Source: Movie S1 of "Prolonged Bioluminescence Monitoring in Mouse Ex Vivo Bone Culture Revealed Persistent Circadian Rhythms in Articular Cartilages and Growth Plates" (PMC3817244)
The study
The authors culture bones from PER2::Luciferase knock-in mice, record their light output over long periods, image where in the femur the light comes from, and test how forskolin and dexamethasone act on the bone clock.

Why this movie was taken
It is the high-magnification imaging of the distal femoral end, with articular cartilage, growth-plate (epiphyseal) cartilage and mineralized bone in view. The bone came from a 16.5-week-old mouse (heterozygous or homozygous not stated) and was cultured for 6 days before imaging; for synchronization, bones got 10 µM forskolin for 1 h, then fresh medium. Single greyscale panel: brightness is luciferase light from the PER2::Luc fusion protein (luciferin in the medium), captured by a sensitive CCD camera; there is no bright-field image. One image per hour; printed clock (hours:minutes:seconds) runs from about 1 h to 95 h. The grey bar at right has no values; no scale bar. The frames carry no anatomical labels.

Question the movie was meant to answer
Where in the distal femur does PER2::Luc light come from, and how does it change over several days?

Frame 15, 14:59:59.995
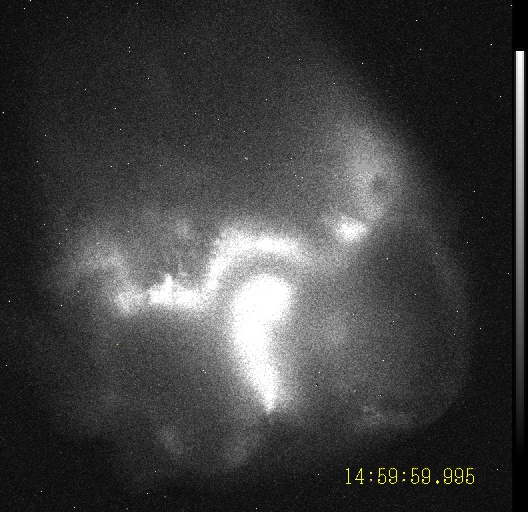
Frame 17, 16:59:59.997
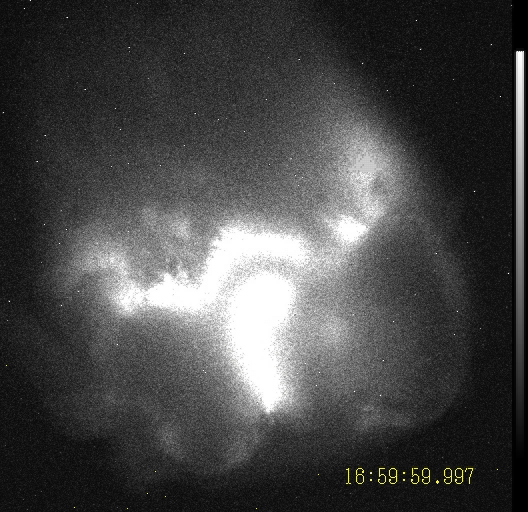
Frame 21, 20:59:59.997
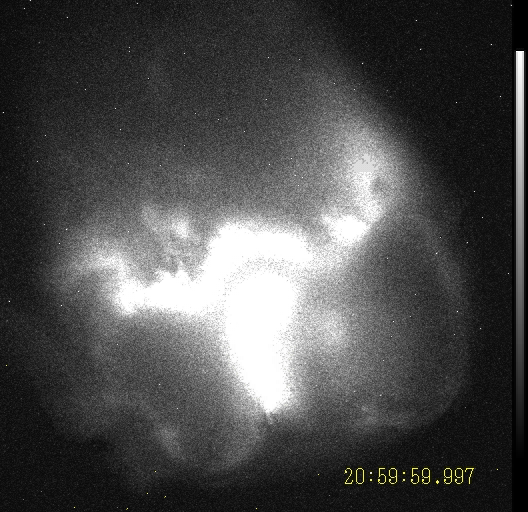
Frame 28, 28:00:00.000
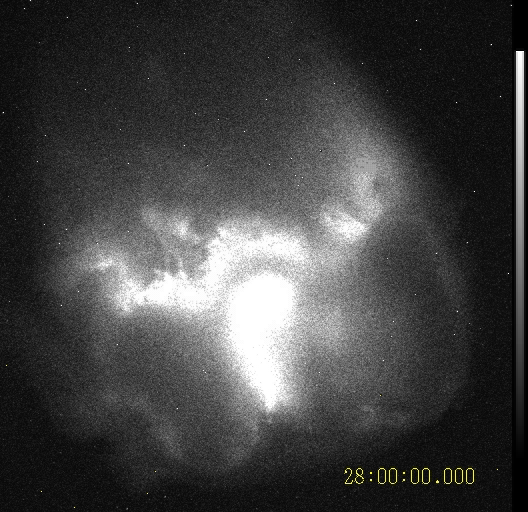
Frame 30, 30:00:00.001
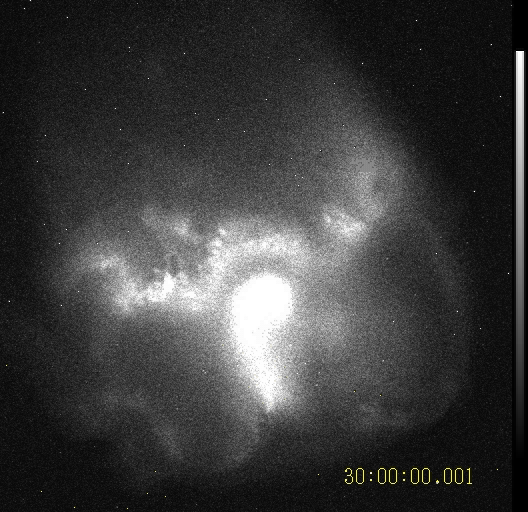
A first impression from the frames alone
Parallel shaftward projections become distinct only from the second cycle. Seen: in the first rise (frames 9-15) this segment shows essentially one hooked spot above a smooth band. At a similar stage one cycle later (frames 41-46) several parallel projections stand out, and they are present again at frames 57-70 and 86-95, while the spot itself becomes less dominant. The spot stays in the same place, so this is not bone drift. Inference: cells along these columns may have been out of phase, low in PER2 or still responding to forskolin in the first cycle and then joined the rhythm. Alternatives are new reporter-positive cells, matrix change that lets light out, or a small focus shift. The columnar form could be chondrocyte columns or cells on primary trabeculae.

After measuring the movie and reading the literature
Small bright spots emerge beside bone growth plate
In one cultured mouse femur, 11 of 14 small bright spots on the shaft-side edge of the growth plate stood out clearly more on the third day than on the first, at the same overall plate brightness, but a slight focus change cannot be ruled out as the cause.

The decisive test is missing: with no z-stack, bright-field image, marker, untreated bone or second bone, the cause of this change cannot be settled. What follows separates what is seen from what is inferred.

The growth plate of this femur brightens and dims once a day. The first reader saw parallel projections join a hooked spot on its shaft side only from the second cycle. The projections are real. Because the movie saturates at each peak, I compared frames in which the plate was equally bright. With spots chosen and measured on separate frames, 11 of 14 late spots on this edge had gained significantly since the first day, against 5 of 24 elsewhere along the plate. The clearest, about 100 µm shaftward of the hooked spot, went from 1±1 to 20±1, 53±2 and 32±2 grey levels over four days. Five of seven named foci gain; two do not.

The timing needs correction. Two columns are already visible around frame 18, on the first peak. Some foci and strands were bright in frames 1-3, faded and returned; Fig 3B shows a branched strand like that of frame 1. The hooked spot keeps its contrast until the fourth cycle. Only 1 of 6 early edge spots is lost later, so this is gain, not replacement.

The reader's idea of cells joining the rhythm is not supported for the foci fitted. Three of six have light above their surroundings that cycles in step with the tissue, one hardly cycles (R2 0.09), and two are weak with shifted fitted phases. Forskolin is untested.

Two explanations are close. Cells or small groups on existing columns may gain PER2::Luc output (about 42%). This fits the concentration on one border, a steady hooked spot nearby, and the non-cycling focus; single PER2::LUC fibroblasts vary in amplitude by 37%. A small focus or settling change (about 35%) fits three things that count against cell-by-cell change: three foci rise together (r 0.63-0.82), 4 of 10 arch-top spots gain too, and the hooked spot shifts 1-1.5 pixels and briefly widens. Lateral registration is within half a pixel but says nothing about axial motion. Column spacing, near 90-100 µm, suggests trabecular or marrow-space structure, which is inference.

Movie S2 cannot resolve the columns. The paper does not mention them and averages over the plate. The nearest work, the same group's fracture study, reports tissue rhythms and invokes desynchronization. What remains new is a local gain at one edge of one bone.

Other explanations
1. Small focus, tilt or settling change, about 35%. For: correlated gain of P1, P2, P3 and gains at the arch top; hooked spot shift of 1-1.5 px and temporary widening. Against: registration 0.5 px or less, which does not test axial motion; relative texture steady in hook (2.3% to 2.1-2.2%) and condyle rim (about 10% to 10-12%), weak tests because both are diffuse; 0 of 7 plate-body and 0 of 4 left-hump spots gain; P1's excess hardly oscillates.
2. Moving or newly reporter-positive cells, about 13%. For: P1 has no contrast at first; the y=268 kymograph suggests a sideways drift of a few pixels. Against: tracking could not separate P1 from the hooked spot; P3 stays within about 2 px.
3. Matrix change or less haze, about 6%. For: background and bone light fall over four days. Against: persists at matched plate brightness and is regional.
4. Forskolin after-effect in the first day, about 3% alone; untestable. Strands bright in frames 1-3 fade within hours, compatible with an acute response or the tail of the preceding rhythm.
5. Display scaling, clipping or noise, about 1%: disfavoured by matched, mostly unclipped frames and split-half selection.

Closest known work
PMC3817244 (source, opened): same movie; only whole-cartilage rhythms.
PMC4772627 (passages opened), nearest: same group, PER2::Luc femurs imaged hourly, growth plate and fracture sites rhythmic, signal suggested to come also from non-chondrocyte cells; fading rhythm attributed to desynchronized clocks, forskolin used to resynchronize. In the passages read, no individual foci or columns.
PMC3315561 (passages opened): single PER2::LUC fibroblasts, amplitude CV 37%, apparent arrhythmicity in short windows. Dissociated cells, not bone.
PMC5446006, PMC4638193 (search results only, not opened): PER2::LUC disc and cartilage explants.
What is left as new: only the local gain of spots at the shaft-side edge in one bone, with focus unresolved.

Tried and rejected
Turnover of foci as the main description: rejected, since only 1 of 6 early-chosen edge spots lost significantly by the late window. Fully independent time courses: weakened by the correlations. Whole-edge granularity: no clear change on the step, where the hooked spot dominates (10-12%, falling to 9-10% late); arch-left edge rises from 4.1-4.6% to about 6-8% but was 6.4-7.8% in frames 1-4. Trough and level-crossing phases: mostly within 1-1.5 h of the plate, but haze-contaminated. Peak tracking: jumps between P1 and the hooked spot, no velocity. Movie S2 granularity: no test. Searches found no paper on individual foci at this border.

